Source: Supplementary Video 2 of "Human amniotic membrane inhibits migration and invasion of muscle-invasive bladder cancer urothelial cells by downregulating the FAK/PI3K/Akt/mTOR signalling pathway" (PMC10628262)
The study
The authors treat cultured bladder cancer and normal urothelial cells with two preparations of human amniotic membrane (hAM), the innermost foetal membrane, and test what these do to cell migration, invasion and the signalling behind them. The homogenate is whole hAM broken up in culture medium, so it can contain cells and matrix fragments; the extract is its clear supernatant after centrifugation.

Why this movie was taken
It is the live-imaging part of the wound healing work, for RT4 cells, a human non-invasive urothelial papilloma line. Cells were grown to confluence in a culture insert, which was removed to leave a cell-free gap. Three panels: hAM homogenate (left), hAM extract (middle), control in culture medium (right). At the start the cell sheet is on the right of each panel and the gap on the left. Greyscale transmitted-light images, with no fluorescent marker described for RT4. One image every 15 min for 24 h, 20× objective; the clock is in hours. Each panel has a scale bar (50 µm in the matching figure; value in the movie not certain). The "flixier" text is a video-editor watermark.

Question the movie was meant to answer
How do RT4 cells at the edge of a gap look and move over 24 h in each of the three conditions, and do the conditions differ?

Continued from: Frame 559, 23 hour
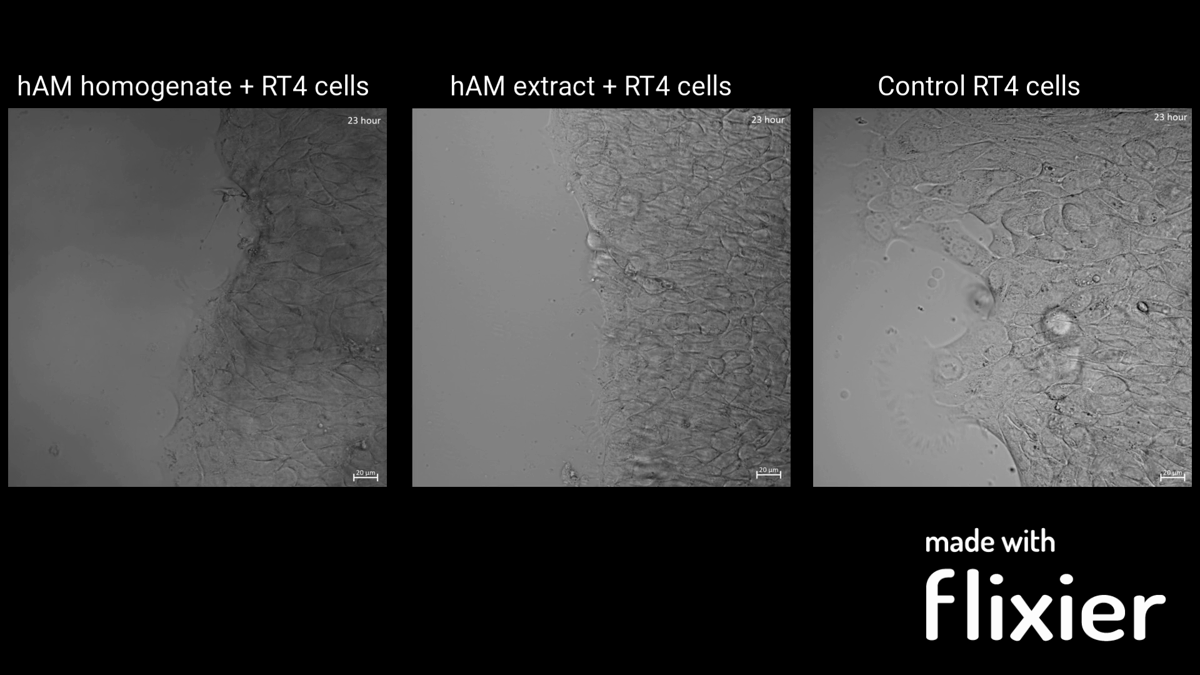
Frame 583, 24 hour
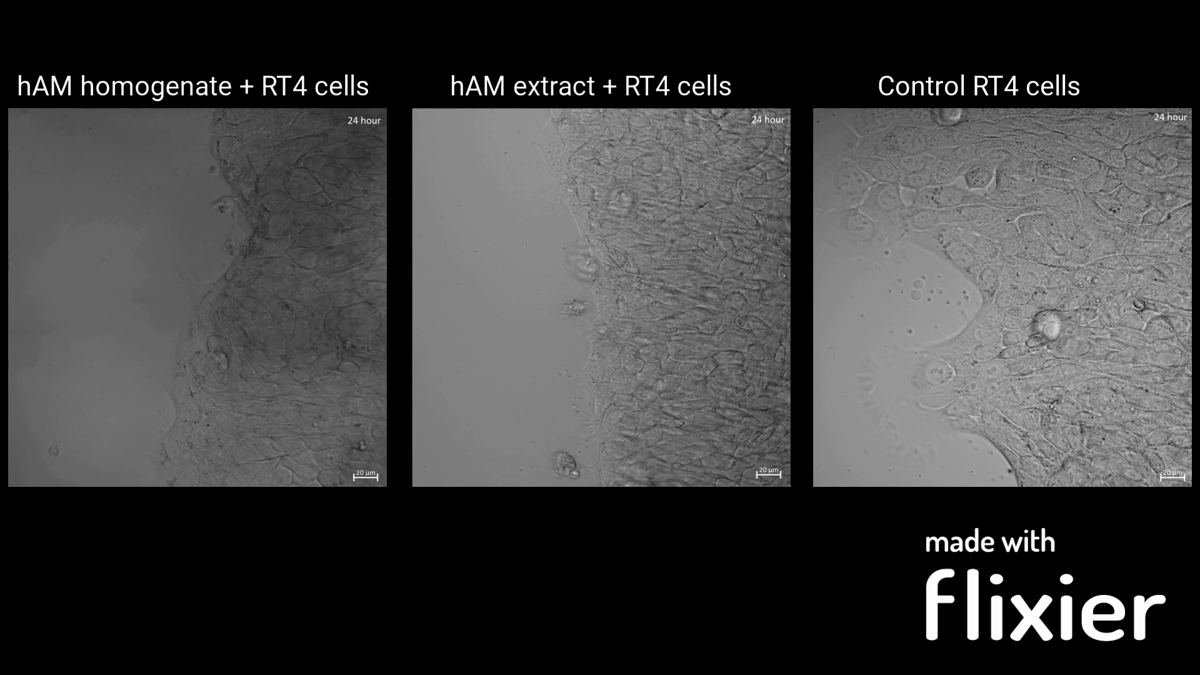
The control RT4 border is re-forming a continuous margin. The rounded body in its cleft clears early and leaves a smooth, sharply curved arc, which fits resealing under tension. The hole inside the upper sheet closes, but small clear spaces open beside other cells, one of which pulls in its edges and rounds up, suggesting mitotic entry or cell death. The refractile cell behind the cleft has stayed round for two hours, longer than any dividing cell here, so death or extrusion is likelier.

Homogenate-treated cells gain little. Their thread-bearing mass compacts as its threads disappear, consistent with cell collapse or retraction, while a cell on the lower flank rounds and looks two-lobed in the last image, perhaps dividing.

The extract-treated border hardly advances. The upper lobe flattens into the margin, leaving the older ball as a pale granular body. A beaded body sweeps along the margin, too fast for crawling, so it is loose.

Across 24 h, control cells move through shifting protrusive lobes, homogenate-treated cells accelerate late, and extract-treated cells advance early and evenly, then slow. One field per condition cannot establish a treatment effect.

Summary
RT4 cells close a gap as a cohesive sheet: border cells protrude and grip the substrate, and junctions carry followers along. At 0 hour no sheet had clearly spread. By 1 hour fine processes fringed the control border and the upper extract border. Between 2 and 3 hours the extract-treated sheet began to advance as a continuous, closely packed front, with cells deep in the layer moving too. The control meanwhile extended finger-like fans while its bodies lagged; by 6 hours bodies were filling ground behind two fans, with a smooth arc between them. Homogenate-treated cells stayed near their starting border, with granular material attached, and began moving at about 7–8 hours.

By 13 hours the control led through shifting protrusive groups, while the extract-treated sheet slowed and later crept. Homogenate-treated cells accelerated late, mainly beside the attached material. By 24 hours, large, thin control cells with visible nuclei occupied the upper front and lower lobe. Cells divided in the extract and control fields: border cells rounded, split into two lobes and flattened within about an hour.

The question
The movie answers partly. It clearly shows how these three fields differ, but not whether treatment caused it, because there is one field per condition and starting borders differed. Control cells moved unevenly by fans and lobes (3, 6, 13 and 24 hours), gaining roughly 120–240 µm. Extract-treated cells led early with an even front (3–9 hours), gaining most of their 105–130 µm by 10 hours. Homogenate-treated cells started late and gained roughly 55–130 µm, least at the attached material (13 and 24 hours). These values are relative to specks on the gap floor where such specks exist, and rely on the printed 20 µm bar. Invasion and signalling cannot be judged.

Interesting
Homogenate bodies stick selectively at the border, and the segment carrying them lags while its flanks advance. They may obstruct or tether leader cells. I am confident of the retention, but the cause is a guess. Other work found that homogenate made some RT4 cells detach (PMC8267883), so weaker grip is another possibility. Labelled amniotic cells, cell-free matrix fragments and inert beads of matching size, with integrin or cadherin blocking, would separate these.

Control front cells become large and thin between scalloped arcs, whereas extract-treated cells stay tightly packed behind an even margin. Extract may favour cohesion over spreading by leader cells. The difference is visible, but this explanation is tentative, since density could produce it. Matched seeding, E-cadherin and actin imaging, traction microscopy and laser cutting of the arcs would test cohesion and tension.

Border cells in extract divide repeatedly, notably at 9–10, 11–13 and 19–23 hours, yet the front slows after 10 hours. Division alone therefore does not drive the advance. The shapes are convincing, but a histone reporter, with and without a division block, would confirm it and show whether division rates differ.

